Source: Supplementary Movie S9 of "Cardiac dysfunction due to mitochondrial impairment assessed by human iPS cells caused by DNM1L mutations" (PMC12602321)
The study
The authors made iPS cells from two children with different DNM1L missense mutations (patient 1 p.Leu406Ser, patient 2 p.Thr586Lys), differentiated them into cardiomyocytes, and compared mitochondria, calcium handling and beating with cardiomyocytes from a healthy donor. DNM1L encodes Drp1, a protein of mitochondrial division.

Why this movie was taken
It is one of 15 movies of beating cells, which fits three lines (control, patient 1, patient 2) at five isoproterenol conditions (none, 0.03, 0.1, 0.3, 1.0 µM). Isoproterenol was used to induce tachycardia; each dose was applied for 5 min before filming. The line and dose in this file are not labelled: if ordered by line it would be patient 1 at 0.3 µM, if ordered by dose, patient 2 at 0.1 µM. Single panel, label-free phase contrast, no fluorescent marker, 4× objective (Sony SI8000). Recordings were 10 s at 150 frames/s; the playback rate of this file is not stated. Scale bar 200 µm.

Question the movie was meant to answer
How do the cells beat in this condition: how often, and how fast do they contract and relax?

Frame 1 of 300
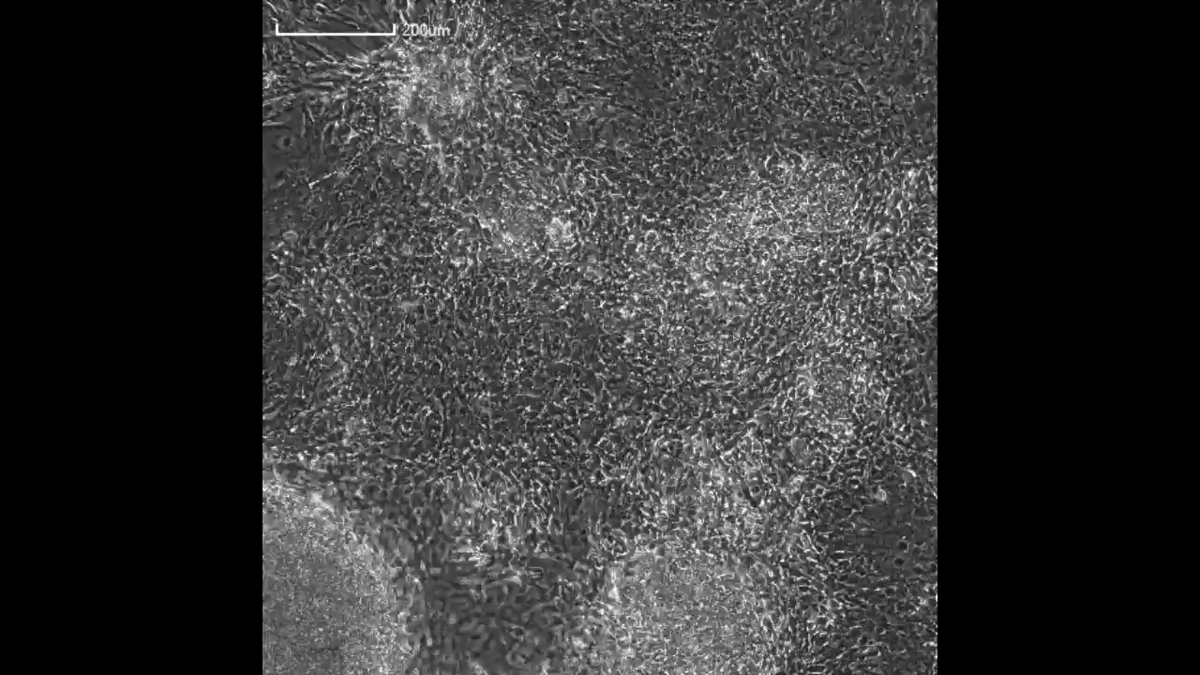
These patient iPS cell-derived cardiomyocytes form a crowded, continuous sheet that probably acts as one electrical tissue. In such cultures, pacemaking cells depolarise spontaneously, gap junctions pass the action potential on, and calcium entering through L-type channels triggers sarcoplasmic reticulum release, so myosin pulls on actin. SERCA and the sodium-calcium exchanger then clear the calcium and the cells relax. Myosin and SERCA both burn ATP, so a Drp1 mutation that disturbs mitochondrial division could plausibly affect either contraction or relaxation.

Isoproterenol tests the system's reserve. Through β-adrenergic receptors it raises cAMP, which speeds the pacemaker current directly and, through PKA, increases calcium entry and relieves phospholamban's brake on SERCA. Beats should become more frequent and relaxation quicker. The same culture field fills the three preceding films of the series and a different one opens with the control and a third appears later, so the films run by line: this is almost certainly patient 1 (p.Leu406Ser) at 0.3 µM.

The sheet is confluent, with small, closely packed cells and no large gaps. Two denser, probably multilayered mounds lie along its lower edge, and elongated cells or fibres converge on a bright cluster near the upper left, suggesting a site under tension. Without labels, cardiomyocytes cannot be separated from any non-muscle cells, and one still cannot tell whether the tissue is resting or contracting.

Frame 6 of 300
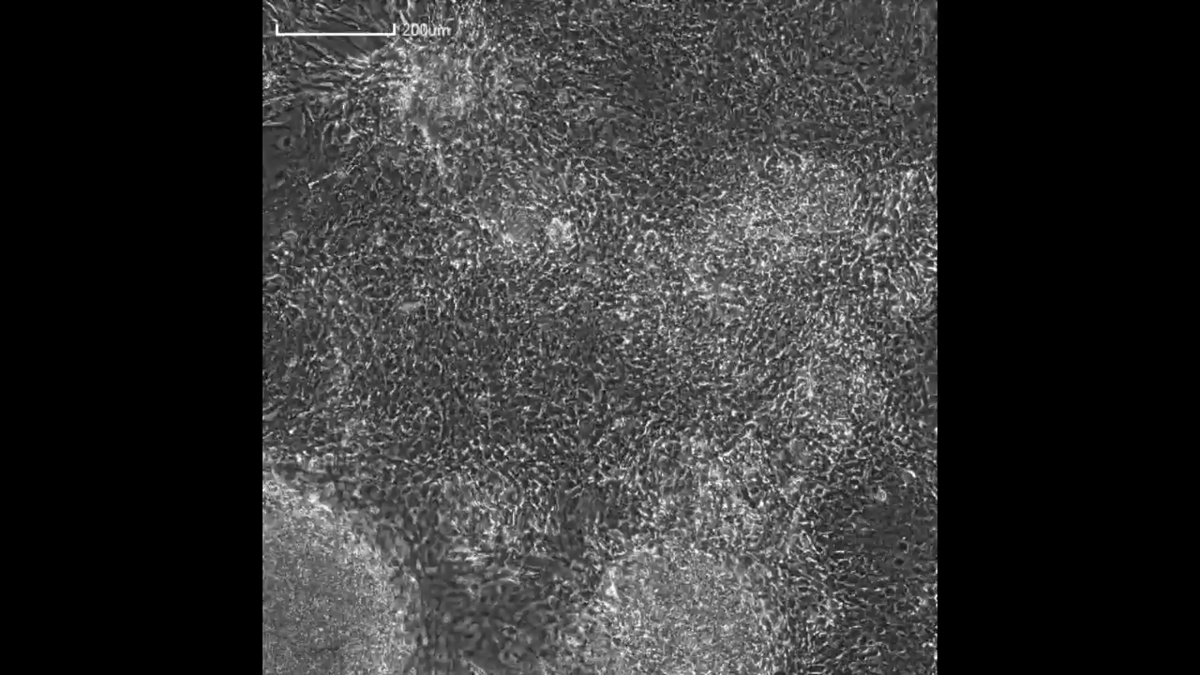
The tissue is contracting: cells across the whole sheet are displaced together, reach their furthest position by about frame 4 and have begun to return by frame 6. Calcium-activated myosin is the likely driver, with SERCA and the sodium-calcium exchanger already starting to lower calcium at the end. Taking the file as the full 10 s, a frame is about 33 ms, so the end of this stroke takes about 0.1 s.

The movement is not confined to the mounds. Cells shift by about 2.4 µm on average at the peak, and most in the tissue between the mounds, while the interior of the mound farther from the field's centre barely moves. The bright cell on the facing edge of the more central mound slides several micrometres outward and along the rim, toward the flat sheet. An edge contracting on its own mound should draw inward, so the neighbouring sheet is probably pulling it. Beat rate cannot yet be judged, because no full cycle has been seen.

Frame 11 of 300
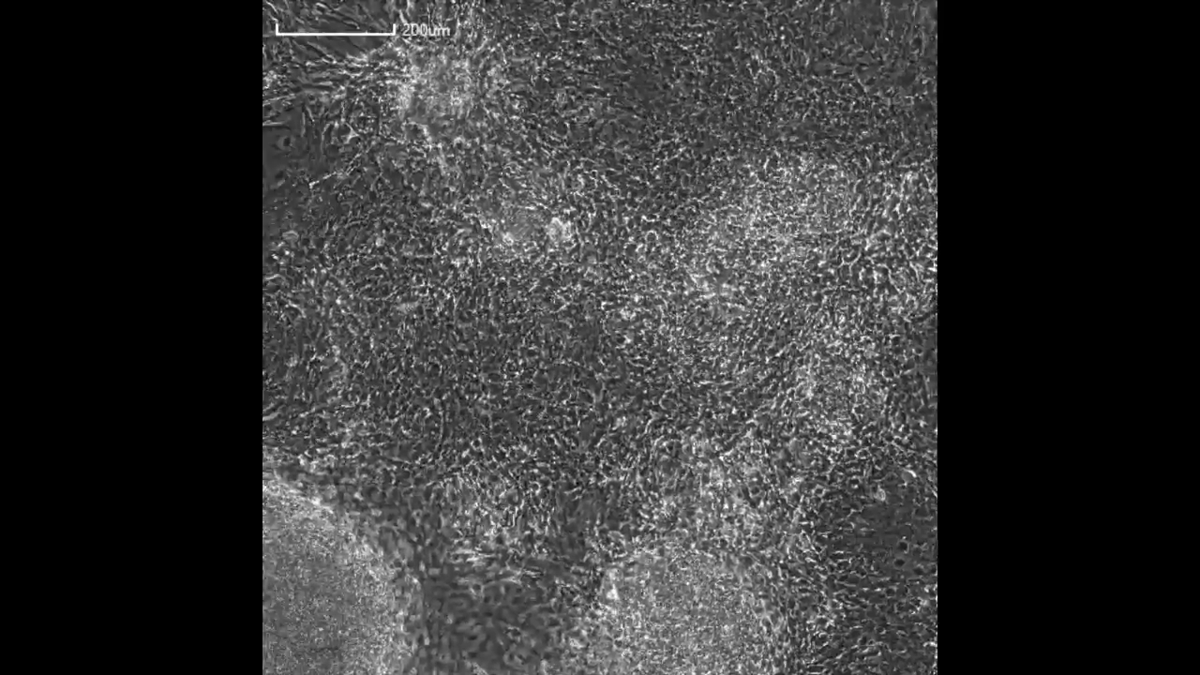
The tissue is relaxing as a whole. Cells throughout the sheet slide back together, and their mean displacement from the resting position falls from about 2.0 to 0.7 µm over these five frames, roughly 0.17 s. This is the pace expected when SERCA and the sodium-calcium exchanger lower calcium, cross-bridges detach, and stretched cells and matrix recoil.

The bright cell on the central mound's edge takes part: it slides back along the rim by more than 3 µm and a little toward the mound's interior. That inward movement is therefore recoil after the neighbouring sheet stops pulling, not shortening of the mound's own myofibrils. The return is slower than the stroke itself, whose final rise took only about three frames. Because the starting point of that stroke was not filmed, its full contraction time and the beat rate cannot be read yet.

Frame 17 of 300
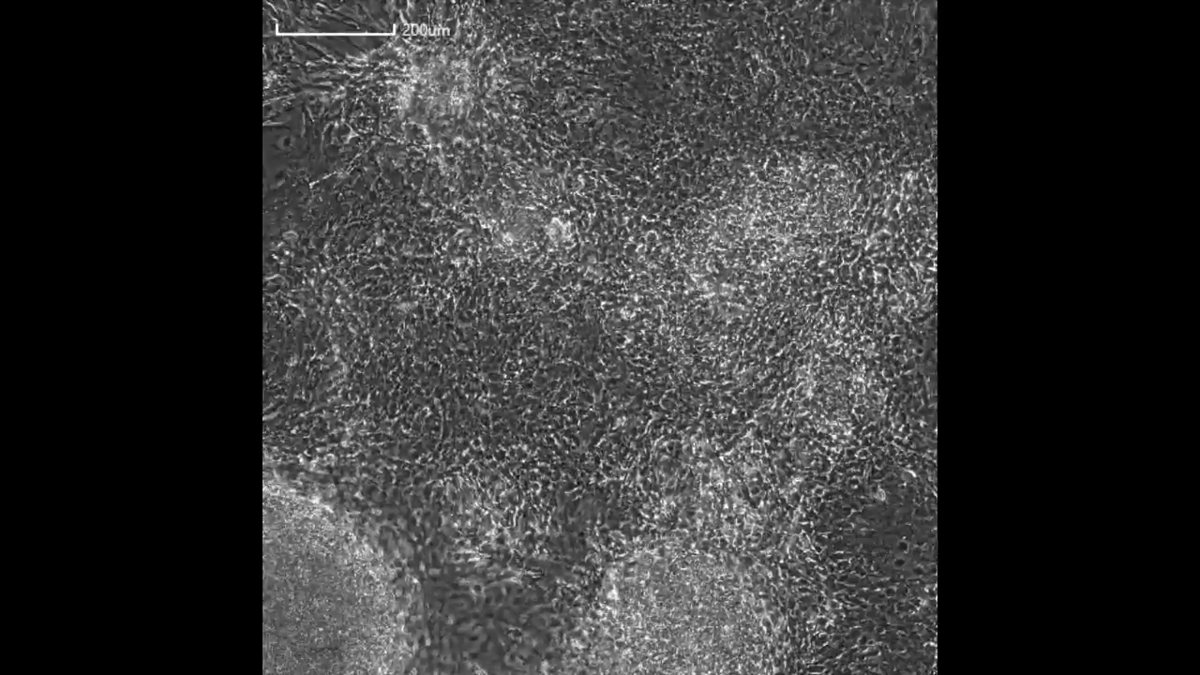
The tissue finishes relaxing and enters diastole. The remaining recoil is over by about frame 14, with cells within about a quarter of a micrometre of their final position, and from then on the sheet is essentially still. The bright cell on the central mound's edge, the other mound's rim and the thin curved cell above them all hold their positions.

The slowing approach to stillness fits elastic settling as the last cross-bridges detach. At rest, SERCA and the sodium-calcium exchanger would be keeping cytosolic calcium low, while pacemaking cells drift toward threshold, faster under isoproterenol if it is acting. A held contraction is unlikely, because the stillness follows a stroke and its full return. Counting from the first frame, stroke and recoil together have taken a little under 0.5 s.

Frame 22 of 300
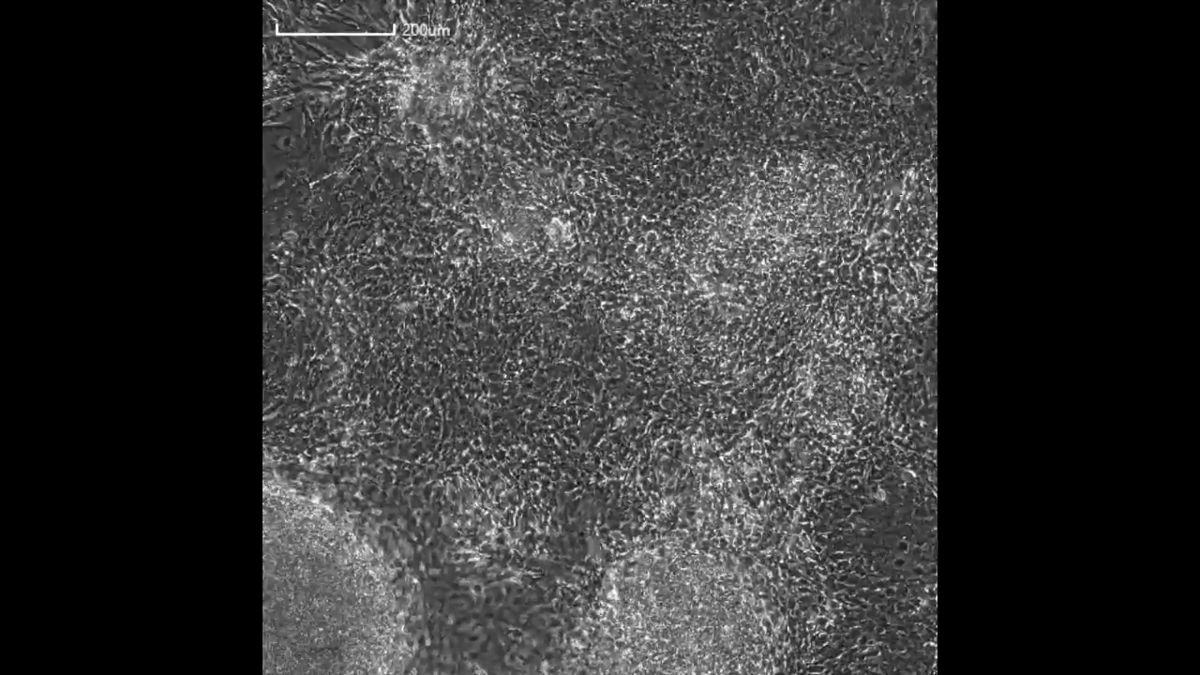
The tissue rests until frame 21 and probably begins a new stroke at frame 22. For most of the interval nothing moves: the bright cell on the central mound's edge, the other mound's rim and the cell outlines in the sheet keep their places, as expected in diastole with calcium low and pacemaking cells drifting to threshold.

At frame 22, isolated patches change at once, mainly in the part of the sheet farthest from the mounds and near the central mound's upper edge. Compression stores this change coarsely, patch by patch, so the patchiness itself says nothing about which cells are active. The abrupt onset after complete stillness still suggests that an action potential has just triggered calcium release. If so, this stroke comes about 21 frames, or 0.7 s, after the one under way in the first frame, a first hint of a rate near 85 beats per minute.

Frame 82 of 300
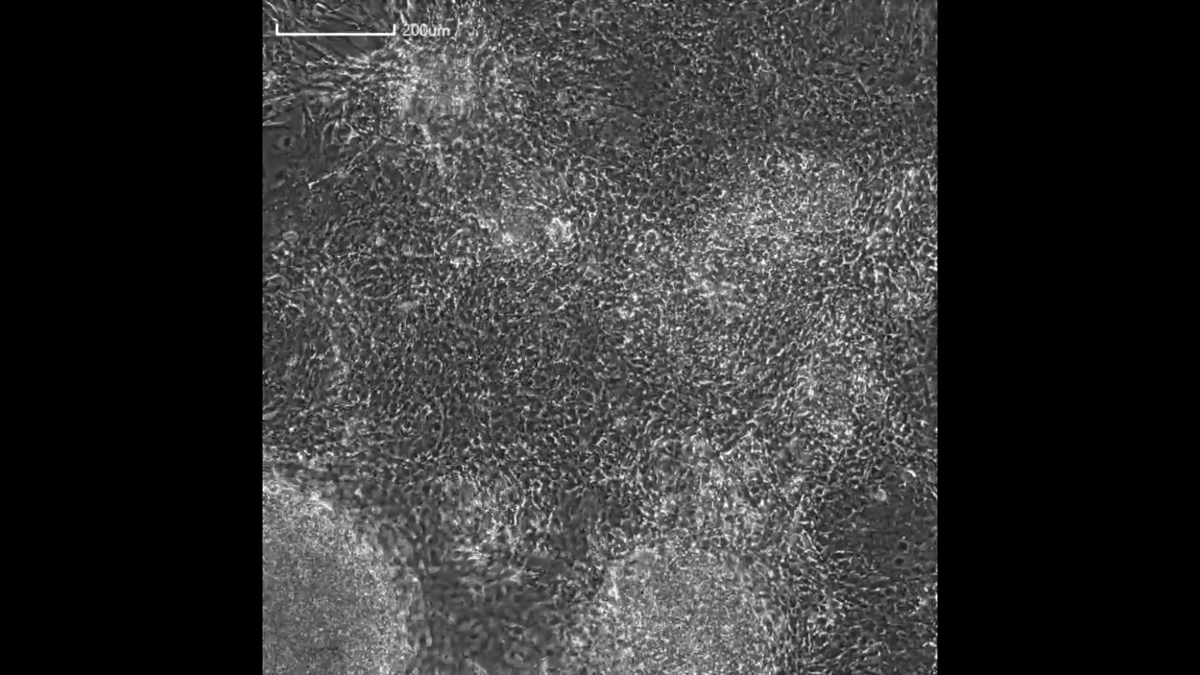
The tissue fires four strokes since diastole, and their timing is uneven. They begin at about frames 22, 36, 60 and 81, giving intervals of about 14, 24 and 21 frames (0.47, 0.8 and 0.7 s). The second therefore comes early and is followed by a longer rest, as an ectopic beat that resets the pacemaker would do. It displaces the cells as far as the others, about 2.4 µm on average, and in nearly the same pattern, which favours a similar site of origin. Lost or repeated frames could imitate the irregularity.

The stroke at frame 22 only looks patchy: compression holds most of the field frozen, but the parts that are refreshed move by about 95% of the usual distance. It gives no evidence of weak calcium release.

Frame 82 is the second frame of the latest stroke, with calcium presumably rising and myosin pulling. The bright cell on the central mound's edge is still slightly inward of rest and has already slid about 3 µm along the rim, and cells return to the same places after every beat.

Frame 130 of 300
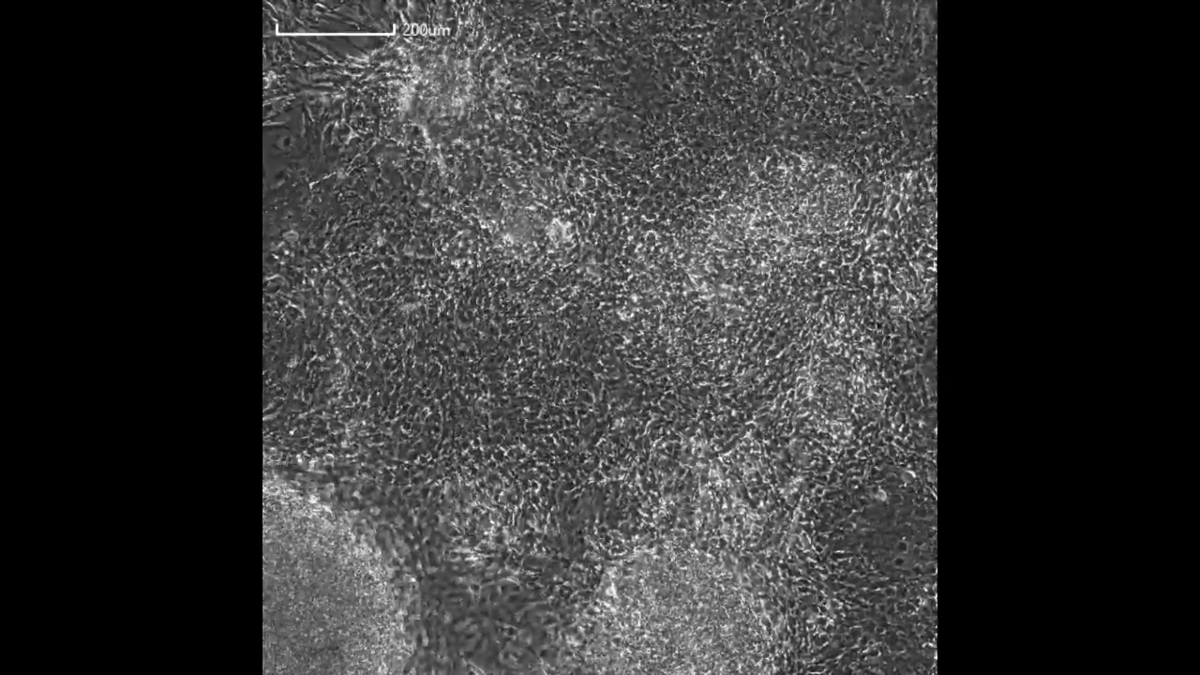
The tissue now beats regularly and elastically. Two more strokes begin at about frames 103 and 124, 22 and 21 frames after their predecessors, or about 85 beats per minute if the file covers 10 s. Between them the whole sheet comes fully to rest, so calcium is cleared well before the next action potential.

Frame 130 is about 0.2 s into the latest beat, with recoil just under way: cells are still displaced by about 1.8 µm of a 2.4 µm peak. The central mound's bright edge cell lies outward of rest, toward the other mound, and along the rim. In each stroke it first flicks inward by about 1.4 µm, then is drawn outward by 2–3 µm. The brief inward flick could be the mound's own shortening or the first pull from the far sheet; the larger outward movement probably comes from the tissue between the mounds, which is displaced more than either mound. Its inward place at frame 82 therefore belonged to early contraction, and outward at 130 to late contraction.

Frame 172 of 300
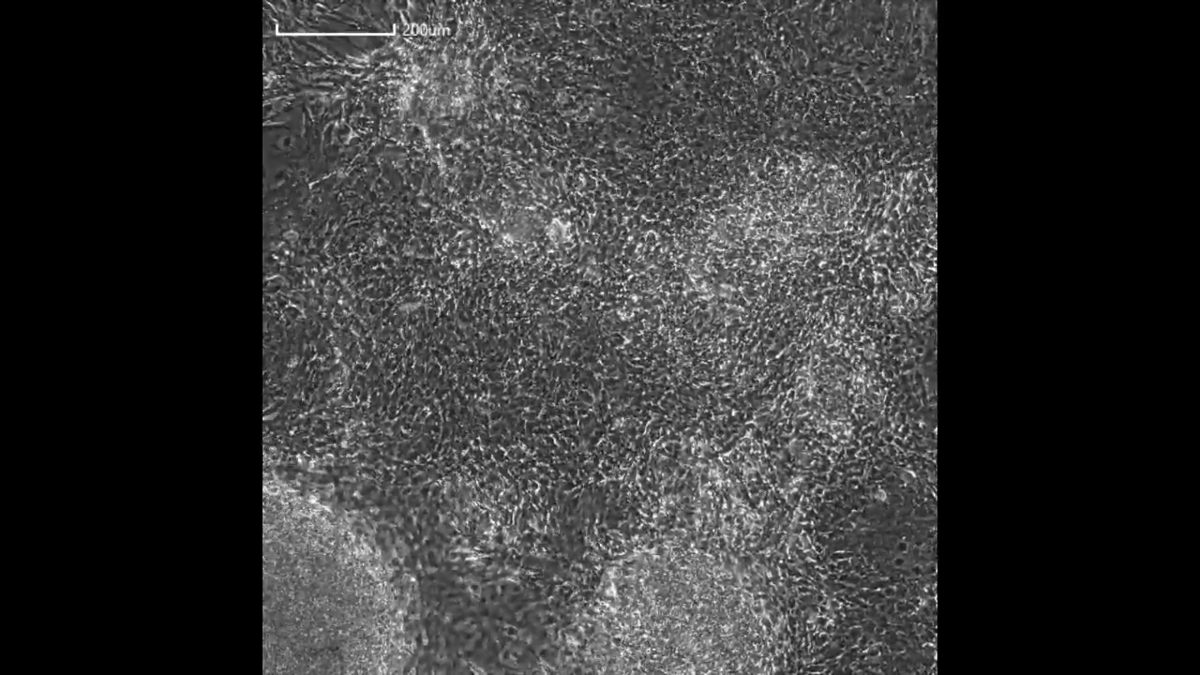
The tissue keeps the same rhythm and resets fully between beats, with strokes beginning at about frames 145 and 166. Frame 172 lies about six frames into its beat, as frame 130 did, so cells sit at the same place on their return path, about 1.8 µm from rest on average. Peak displacement is the same from beat to beat, about 2.4 µm, with no alternation of strong and weak beats and no progressive tightening, so calcium release and clearance are probably well balanced.

The latest beat shows its phases clearly. The sheet is motionless through frame 165; at 166 all of it starts to move, and it is near full displacement two frames later. The edge cell of the central mound flicks inward at 166 and is outward by 168. An abrupt onset from complete stillness identifies this as contraction launched from diastole. Steady pacing alone cannot separate isoproterenol's effect from the line's own rate.

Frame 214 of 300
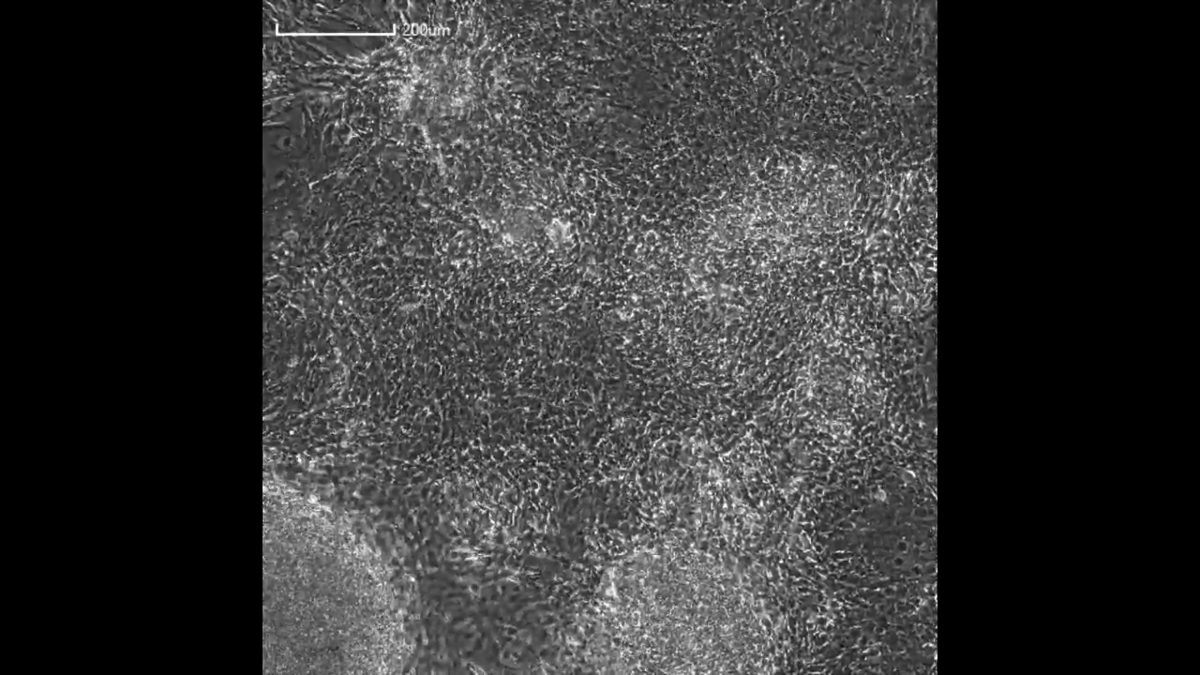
The tissue keeps its rhythm through two more strokes, beginning at about frames 187 and 208. Frame 214 again catches it early in recoil, with cells about 1.8 µm from rest and in the same arrangement as at frame 172. No beat is missed and no drift builds up. Rate and force therefore look stable over this short window, as expected if any isoproterenol response had plateaued during the 5 min before filming.

The beat begun at 187 passes half of its recoil by about frame 195 and is nearly at rest by 200, so diastole lasts until the next stroke at 208. That leaves roughly a third of each cycle still, with SERCA and the exchanger having lowered calcium before the next action potential.

Small movement need not mean weak myosin force. Adhesion to the dish and mutual pulling across the confluent sheet oppose shortening, so cells that contract can be held near constant length. A Drp1-related loss of energy reserve cannot be judged from displacement here alone.

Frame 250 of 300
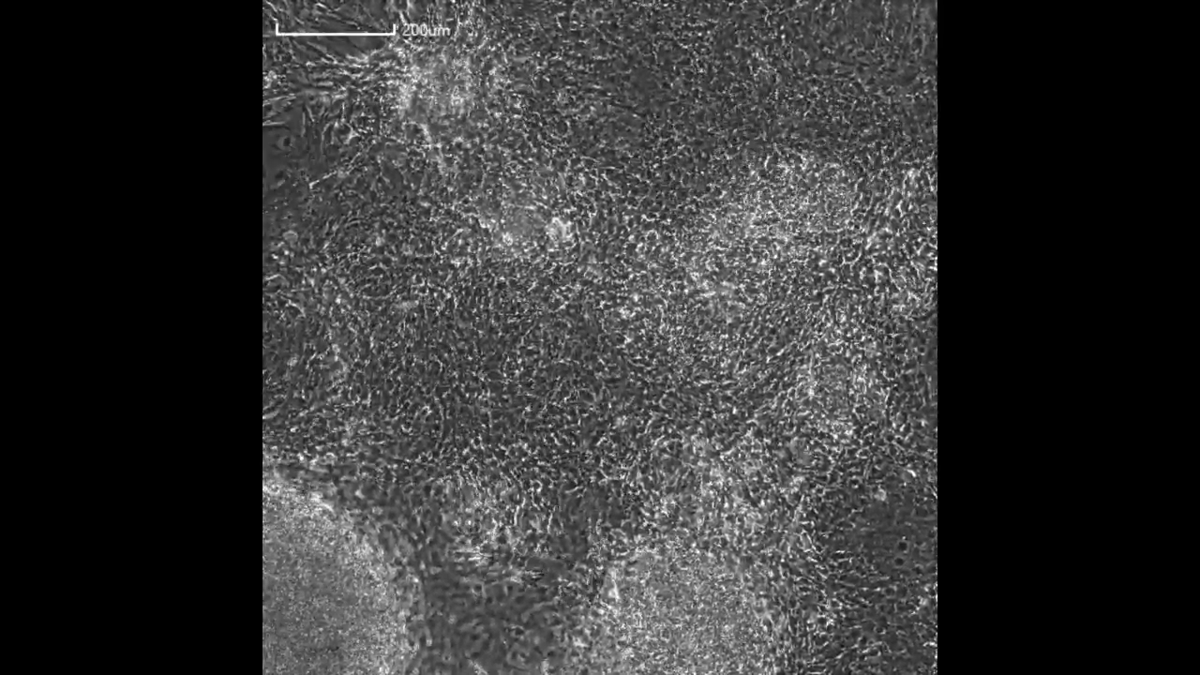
The tissue completes another beat and fires the next. Its stroke begins at about frame 229, is near full displacement by 231, and peaks at about 232; recoil passes halfway at about 237 and is nearly over by 242. Stillness follows to frame 249. If the file covers 10 s, the sheet rises in about 0.07 s, stays more than half displaced for about 0.28 s and rests for about 0.2 s of a 0.7 s cycle. Calcium is therefore probably released and cleared well before the next action potential, leaving the pacemaker's drift to threshold to set the rate.

Frame 250 is the first frame of the following stroke. The bright cell on the central mound's edge has flicked inward by about 1.6 µm from rest, as it does at the start of every beat, whereas at frame 214 it was outward late in a stroke. Isoproterenol could shorten systole by freeing SERCA from phospholamban, but one film cannot show that, nor normal relaxation in the mutant cells.

